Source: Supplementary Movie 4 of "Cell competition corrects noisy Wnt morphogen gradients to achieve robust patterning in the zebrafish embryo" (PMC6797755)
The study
The authors image Wnt/β-catenin signalling in early zebrafish embryos and use heat-shock-driven plasmids to place scattered cells with altered signalling among normal neighbours, then follow what those cells do.

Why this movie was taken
It is the control for a companion movie in which the scattered cells also express an active β-catenin. Here the plasmid gives membrane-tagged GFP alone (green), in a mosaic of cells; the method uses a 1 h heat shock at 37 °C from 4.3 hours post-fertilization (hpf). All cell membranes are marked with membrane mKO2 (magenta). Left: 3D projection of a living embryo, filmed around 7 hpf. Right: magnified view of the white boxed area. Images were taken every 2 min and play at 15 frames/s; no clock is printed and the exact start and end times are not stated. Scale bar on the left 100 µm; the white line on the right has no printed value.

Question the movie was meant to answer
How do cells expressing only membrane GFP behave over time among their neighbours, in number, shape and position?

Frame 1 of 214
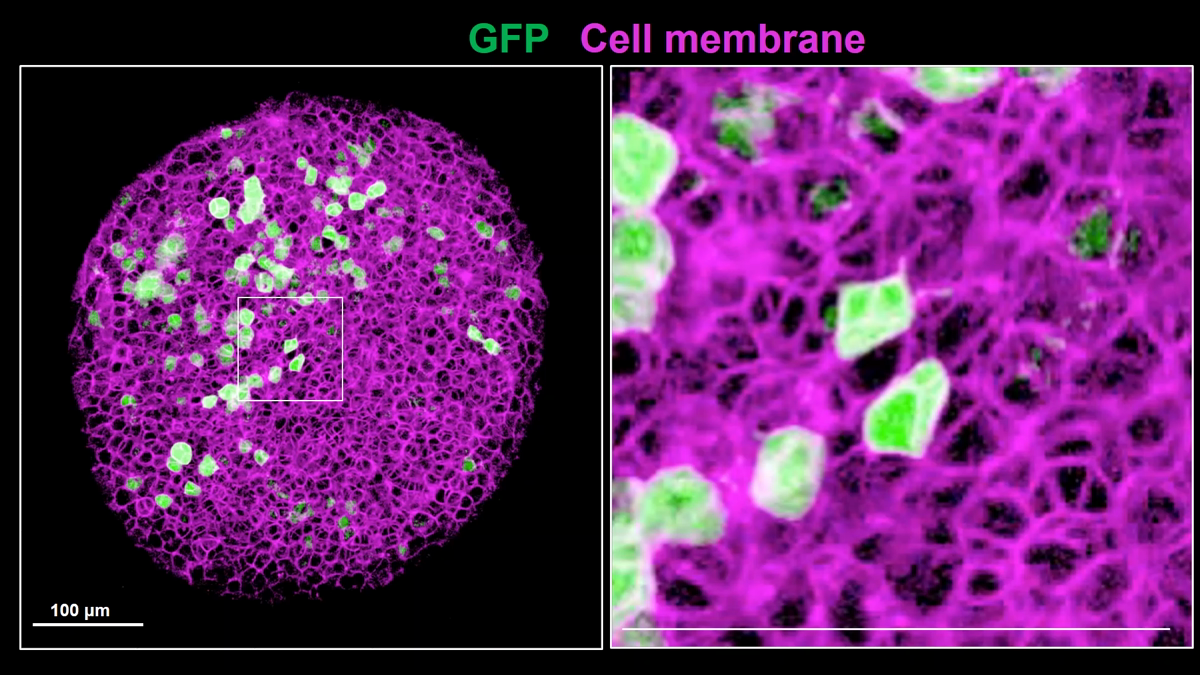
This is the blastoderm of a gastrulating zebrafish: a thin enveloping layer over several layers of loosely adhesive deep cells. At about this age, other work shows these cells dividing, intercalating and spreading over the yolk (epiboly) while graded Wnt/β-catenin signalling helps pattern the head-to-tail axis. Membrane mKO2 outlines every cell. Injected plasmid is inherited unevenly, so after heat shock only some cells make membrane GFP. Those cells should signal as their neighbours do. Heat shock and imaging reach every cell, so comparing GFP cells with neighbours tests what plasmid and GFP do to survival, shape or place. The companion movie's active β-catenin cells can then be judged against them.

At this moment the GFP cells sit singly and in small clusters, unevenly spread across a continuous blastoderm. The clusters are probably related cells that inherited plasmid together, and the range of brightness probably reflects plasmid dose and depth. In the magnified region, GFP cells are roughly 10–15 µm across, smooth-edged and rounded or polygonal, packed against unlabelled neighbours. One angular profile has an internal membrane boundary, perhaps a fold or two abutting cells, and a fine process at its corner, probably a protrusion. Outside it, two bright GFP cells are nearly spherical and about 20 µm across, as cells rounding up for mitosis would be. No well-resolved GFP cell is obviously fragmenting, but one frame cannot show whether they will persist, divide or move.

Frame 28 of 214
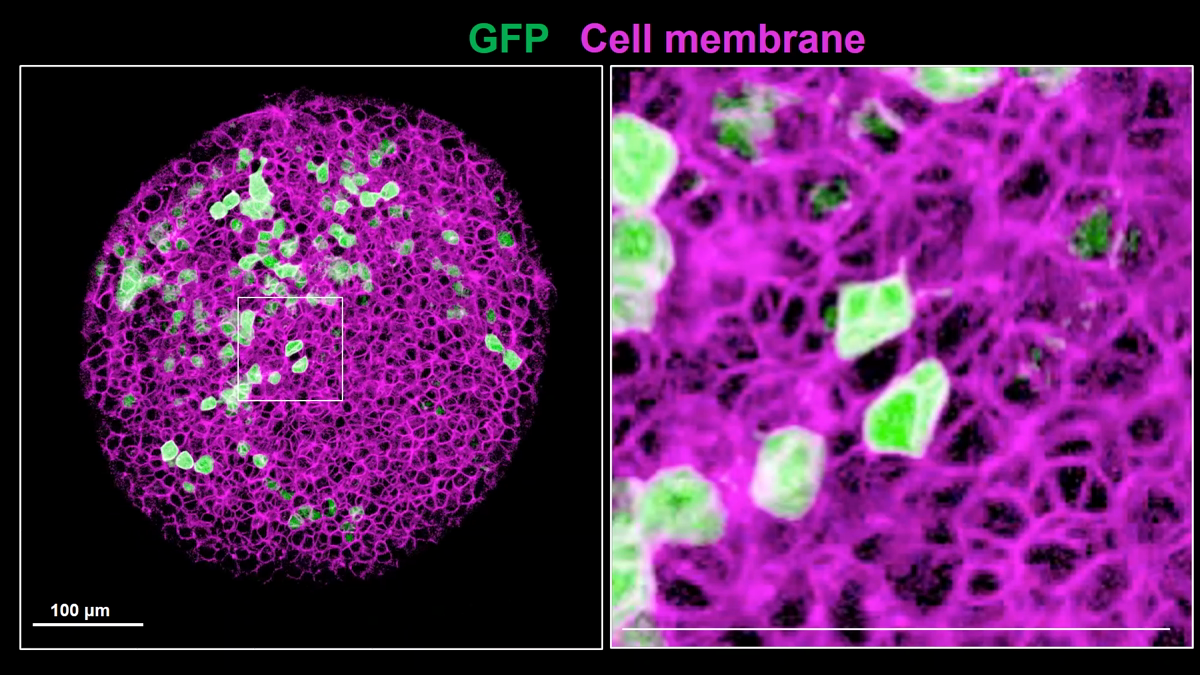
GFP cells are dividing, so expressing this membrane marker does not block mitosis. Toward the edge of the visible blastoderm, a large, nearly spherical cell, the shape mitotic cells take as cortical tension rises and adhesion loosens, pinches into a figure of eight and becomes two rounded, abutting daughters within about 4 min. The daughters later turn angular and line up with a third GFP cell, probably as they regain contacts, and both stay bright, consistent with sharing the parent's tagged membrane. On another flank a dimmer round GFP cell splits into two just as quickly. A second bright sphere nearby, already creased, opens into two joined lobes, either a division or two overlapping cells drawing apart.

Within the boxed region, the two angular GFP cells persist next to each other and change shape modestly. The magnified view stays fixed on the opening moment, so its stillness is not evidence that cells stopped moving. Near the first dividing cell, small GFP cells shrink from view without visible fragments. A round unlabelled cell beside them shrinks away too while the tissue edge draws inward, so a change in imaged depth is likelier than death. Most GFP cells remain intact, with no general loss.

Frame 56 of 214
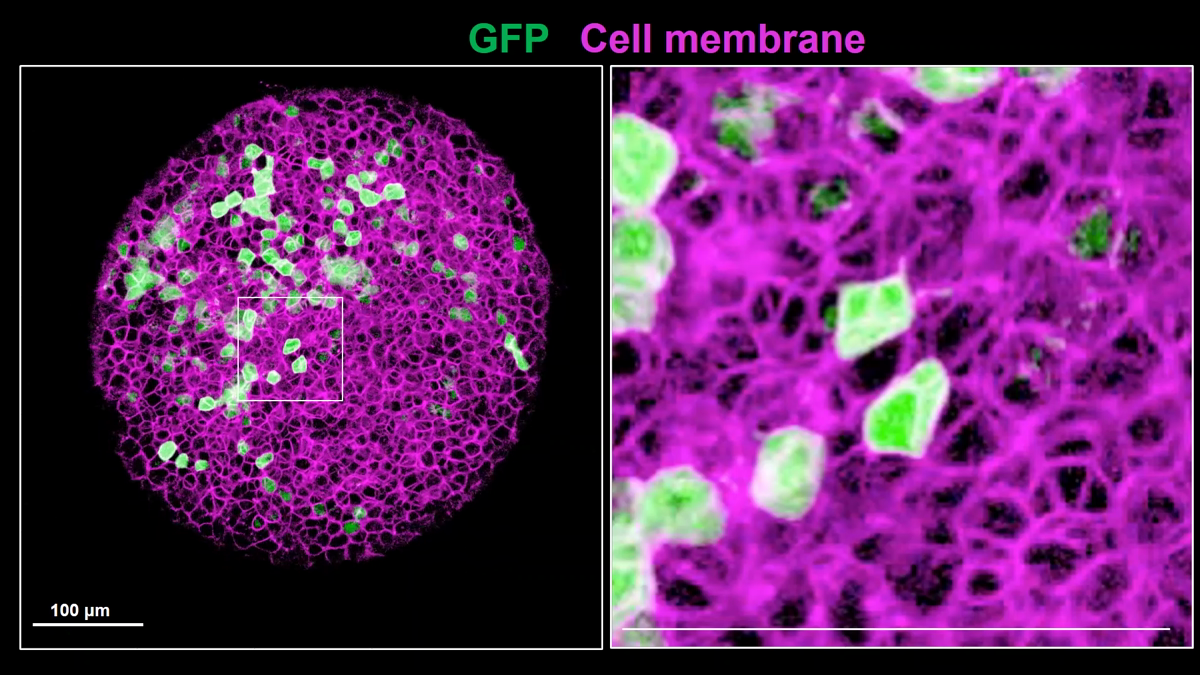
The GFP cells stay integrated in the blastoderm while the tissue slowly rearranges around them. The boxed pair remains intact, angular and near the same neighbours throughout, so neither membrane GFP nor the heat shock is driving these cells out.

Near the margin, the two daughters and the third GFP cell aligned with them diverge: the outermost daughter becomes rounder and stays bright, while the other two gradually show smaller profiles. No new daughters appear. The smaller profiles probably reflect cells turning or slipping beneath neighbours, since neither cell fragments. Farther along that margin, several dim GFP cells drop out of view as the visible edge of the embryo also shifts inward by roughly 10 µm, so tilt, drift or movement out of the imaged depth explains this better than selective death.

Just outside the box, toward the denser GFP region, a diffuse GFP patch becomes broader and brighter until it is about 40 µm across. It looks thin and overlies several smaller cell outlines, so it is probably one flat enveloping-layer cell seen face-on. In other work, wild-type enveloping-layer cells at 6 hpf have surface areas of 750–1750 µm² (PMC8034978), which fits. It probably grows clearer as the surface enters the imaged depth, or as GFP accumulates.

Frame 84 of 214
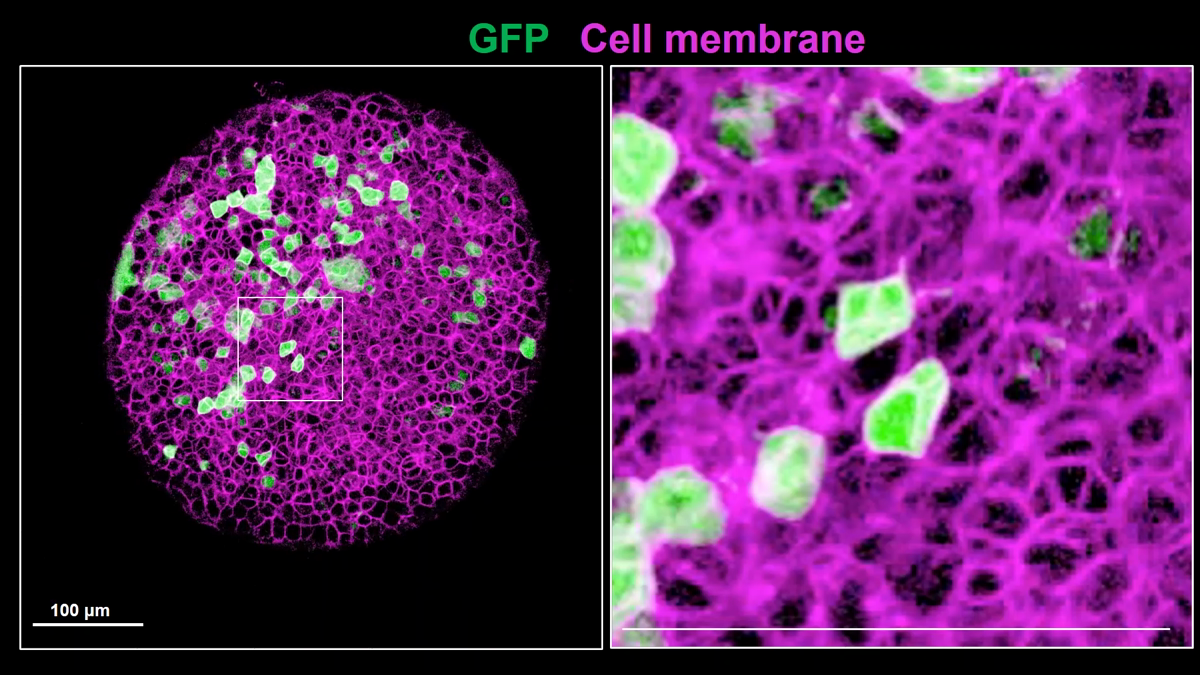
The GFP cells remain intact and keep roughly the same neighbours in the boxed region, where the angular pair drifts only slightly and the adjacent third cell stays with it. Elsewhere, bright clusters change outline as cells exchange contacts, without obvious fragmentation.

On the flank opposite the densest GFP cells, two joined bright profiles narrow into a thin dumbbell, and within about 20 min only one polygonal profile remains, briefly trailing a fine thread. Probably one cell slid out of the imaged depth, or an extended cell drew itself in; no debris is left. The number of profiles therefore falls without visible death.

At the lower margin, the rounded daughter shrinks in profile without dividing. Its middle companion fades out, and dimmer GFP cells nearby disappear as the visible tissue edge retreats. Unlabelled cells are lost from view there too, which favours embryo tilt or a change in imaged depth over GFP-specific death.

The face-on GFP patch persists, still about 40 µm across and overlying smaller outlines. Another, near the margin, becomes a smooth strip along the embryo surface, as a flat enveloping-layer cell would when turned edge-on. The mosaic thus probably includes enveloping-layer as well as deep cells.

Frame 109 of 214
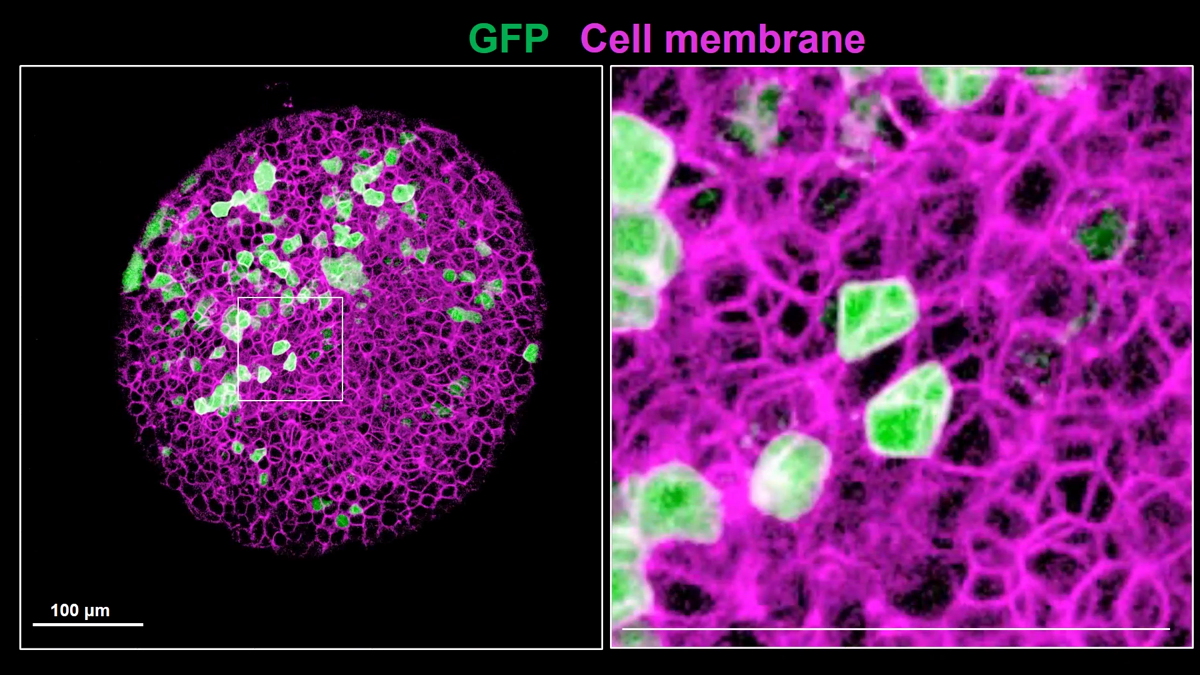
The GFP cells persist within a remodelling blastoderm, with no sign that they are being eliminated. In the whole-embryo view, the boxed angular pair stays intact and side by side while the gap between them narrows slightly. An elongated bright cell among the denser GFP cells becomes more compact, probably as contacts rearrange.

Along the lower margin, GFP cells come into view one after another until about three are visible, while dim cells at the neighbouring margin are lost. Gain on one flank and loss on the other, as the outline of the whole embryo shifts, favours tilt or rotation over local birth and death.

The magnified view, held on its opening image until now, starts to move from that opening moment, so it goes back to the start of the recording and is not contemporary with the whole-embryo view beside it. Within about 4 min of that start, the upper angular cell has lost its fine corner process, probably a short-lived protrusion that retracted, and the lower cell is broader and less tapered. Surrounding unlabelled outlines change too, so this remodelling is not peculiar to GFP cells.

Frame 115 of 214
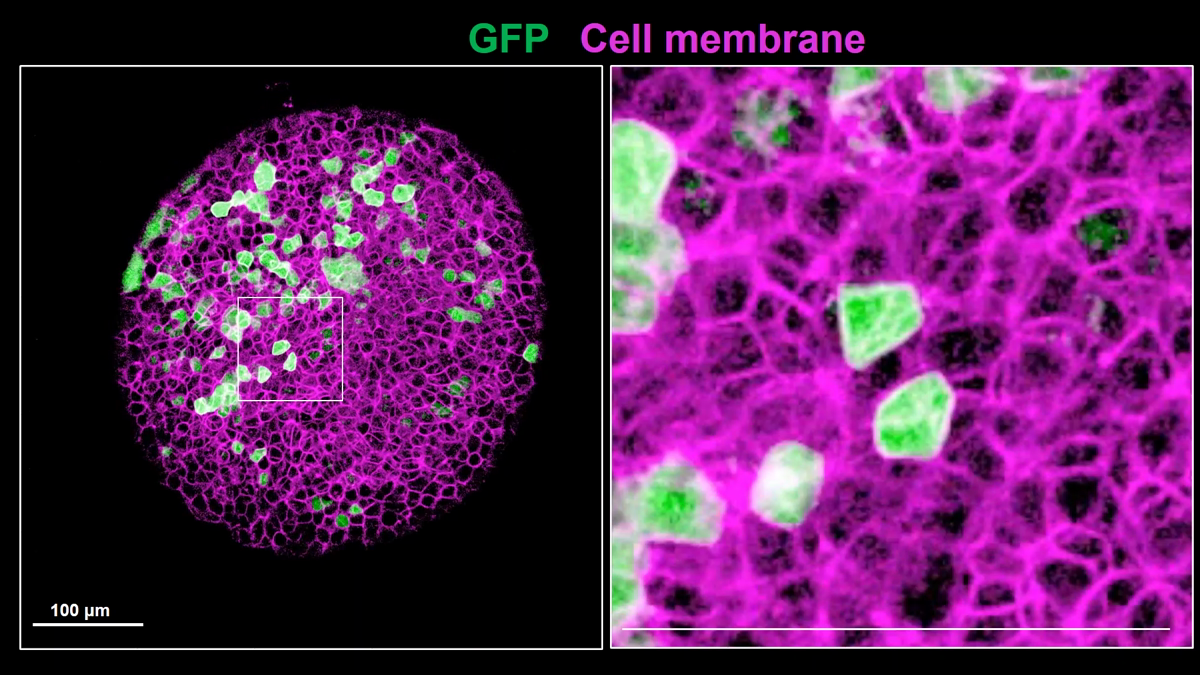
The two angular GFP cells hold their place while reshaping, as living, loosely adhesive cells do when cortical tension and contacts shift around them. The lower one shortens into a compact polygon and the upper one keeps a straight flank, without rounding up or dividing. The internal ridges in the lower cell fade while its profile stays whole. They were probably facets or folds of one cell's membrane, which weakens my opening suggestion of two abutting cells. Unlabelled neighbours change outline just as quickly, so the GFP cells look like ordinary participants in this remodelling.

One faint, speckled GFP profile to the side of the pair nearly vanishes while a brighter one nearby persists. The faint signal is probably from a deeper cell leaving the sampled depth, and I see no clear breakup.

The whole-embryo view is now held still, so it says nothing about movement here. The magnified sequence probably replays the same period from near its start, and its changes should not be added to the later whole-embryo events.

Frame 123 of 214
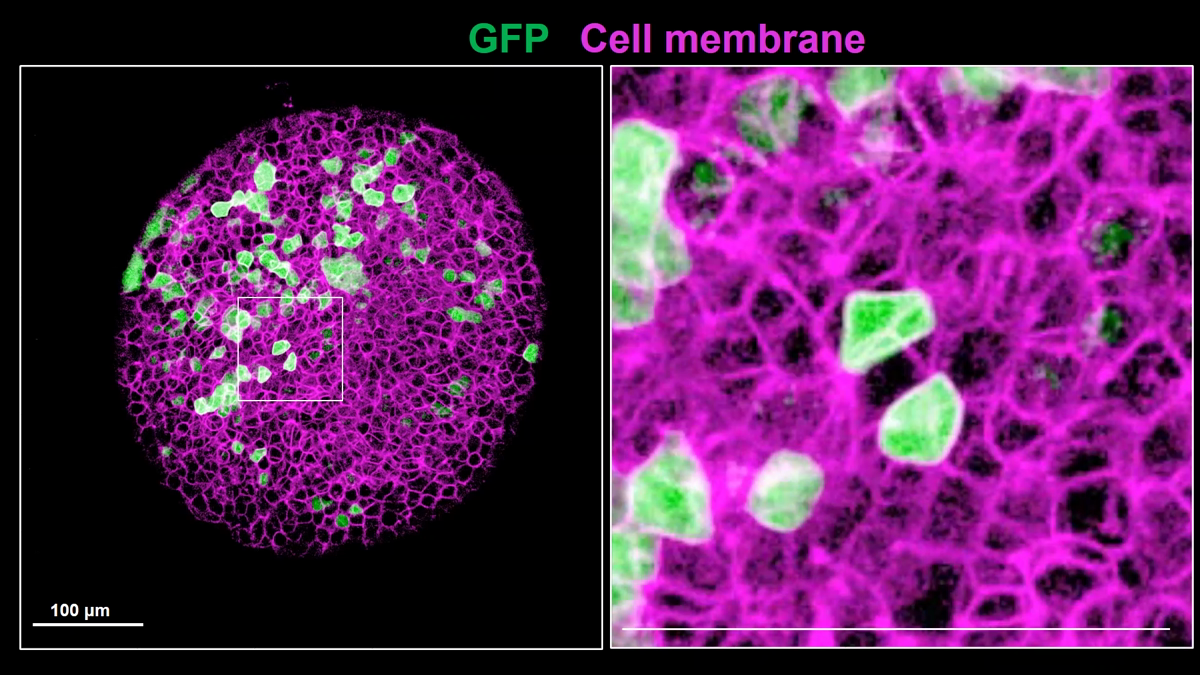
The GFP cells keep reshaping without rounding up, dividing or breaking apart, which is what loosely adhesive deep cells do as cortical tension and contacts shift. The upper cell of the pair stretches along its top edge toward one corner, where a faint, short process comes and goes, probably a small protrusion. The lower cell narrows to a blunt point facing it. Internal ridges become clearer in the upper cell without prior rounding, so they are more likely membrane facets or folds than a new division plane. The two cells shift slightly together and keep a similar gap, while unlabelled outlines around them also rearrange.

The faint GFP profile that had nearly vanished beside the pair returns as a compact signal, supporting movement in and out of the sampled depth rather than death. New weak speckles elsewhere could likewise be deep cells coming into range, so changes in the visible count are not reliable evidence of birth or loss.

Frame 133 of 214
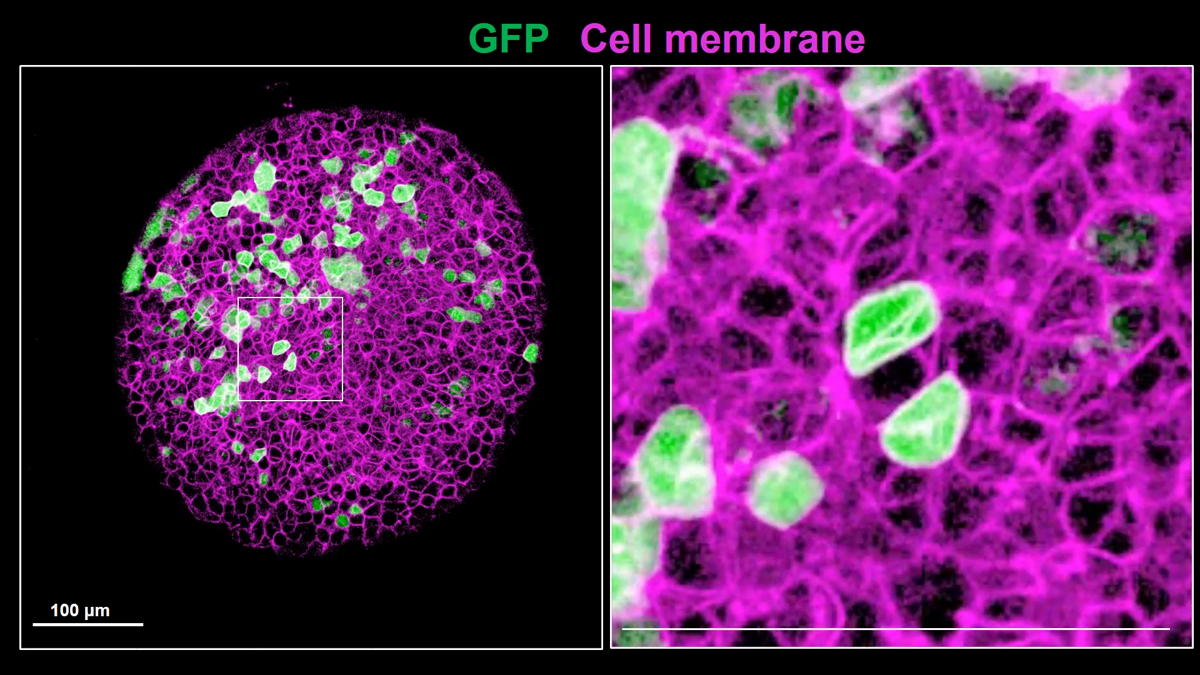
The GFP cells continue to reshape while keeping their places, consistent with live deep cells adjusting surface tension and contacts. The upper cell of the central pair gradually changes from a polygon with pointed corners to a smoother oval. Its internal ridges sharpen, but it neither becomes spherical nor separates into daughters, so membrane facets or folds still fit better than division. Its partner keeps a narrow end pointing toward it, and the gap between them persists, so the two cells stay close without visibly joining. Nearby, another GFP cell loses its pointed top and becomes more compact, showing that the smoothing is not unique to the pair.

The weak, speckled profiles shift rather than disappear: one spreads through much of a single mKO2-outlined cell. Weak expression in that cell is therefore a possible alternative to my earlier view of these speckles as deeper cells. Unlabelled outlines rearrange alongside, and no GFP cell clearly breaks up or leaves.

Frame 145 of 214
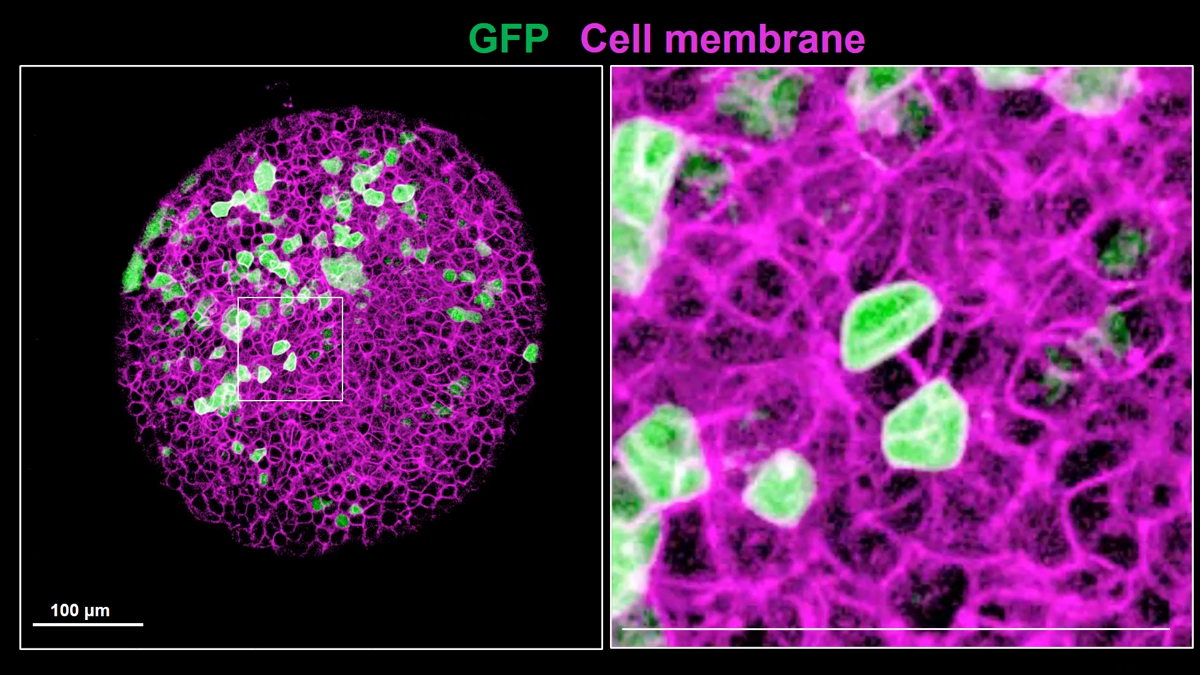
The GFP cells go on trading one shape for another without dividing or leaving, as expected of living deep cells whose cortex and contacts are continually adjusted. The lower cell of the central pair gradually draws in its tapered end and becomes a compact, blunt polygon, while the upper cell sharpens again at one corner. The upper cell's crossing ridges reduce to one main line with no daughters separating, which further supports folds or facets over a division plane. Unlabelled mKO2 membranes become clearer across the gap between the two, so neighbouring cells probably occupy it and keep them apart.

A small bright body appears beside the lower cell midway, lengthens slightly, then fades. It may be a brief protrusion or a shed membrane fragment; the cell stays whole, so it is not evidence of death. The weak speckles rearrange but remain largely within the same outlined cells, favouring low expression or internalised membrane there over passing deeper cells.

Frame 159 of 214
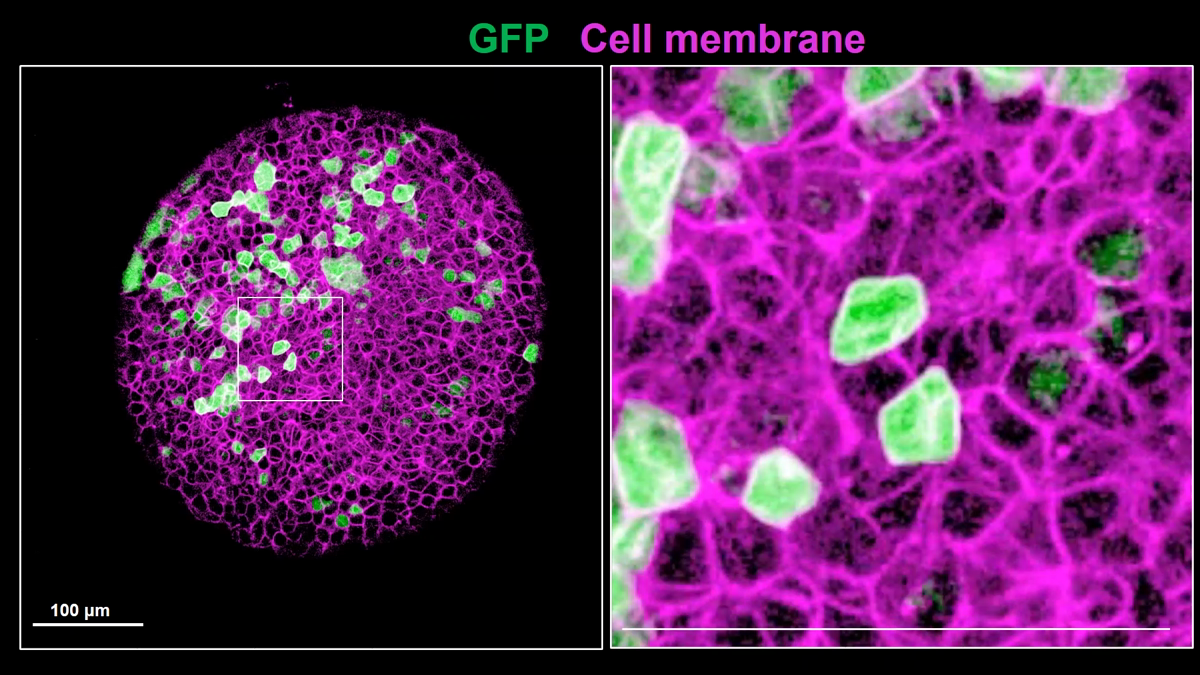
The GFP cells keep remodelling reversibly, which fits live cells balancing cortical tension against changing contacts rather than cells being expelled. The lower cell of the central pair reverses its recent blunting: its end facing the partner is drawn out into a peak while its body narrows. A ridge runs down from that peak, but the cell neither rounds up nor splits, so a fold or facet remains likelier than a division plane. The upper cell loses its pointed corner and becomes squarer, and the gap between the two stays open.

A small bright knob appears on the lower cell's flank, then is gone. Like the earlier bright body there, it is probably a brief protrusion or bleb that leaves the cell intact.

In one weakly labelled neighbour, the speckles alternate between scattered and gathered, ending as a compact central patch within the same mKO2 outline. This could be an internal membrane pool, though a deeper GFP cell beneath it would look similar. Surrounding unlabelled outlines rearrange too, and no GFP cell visibly fragments.

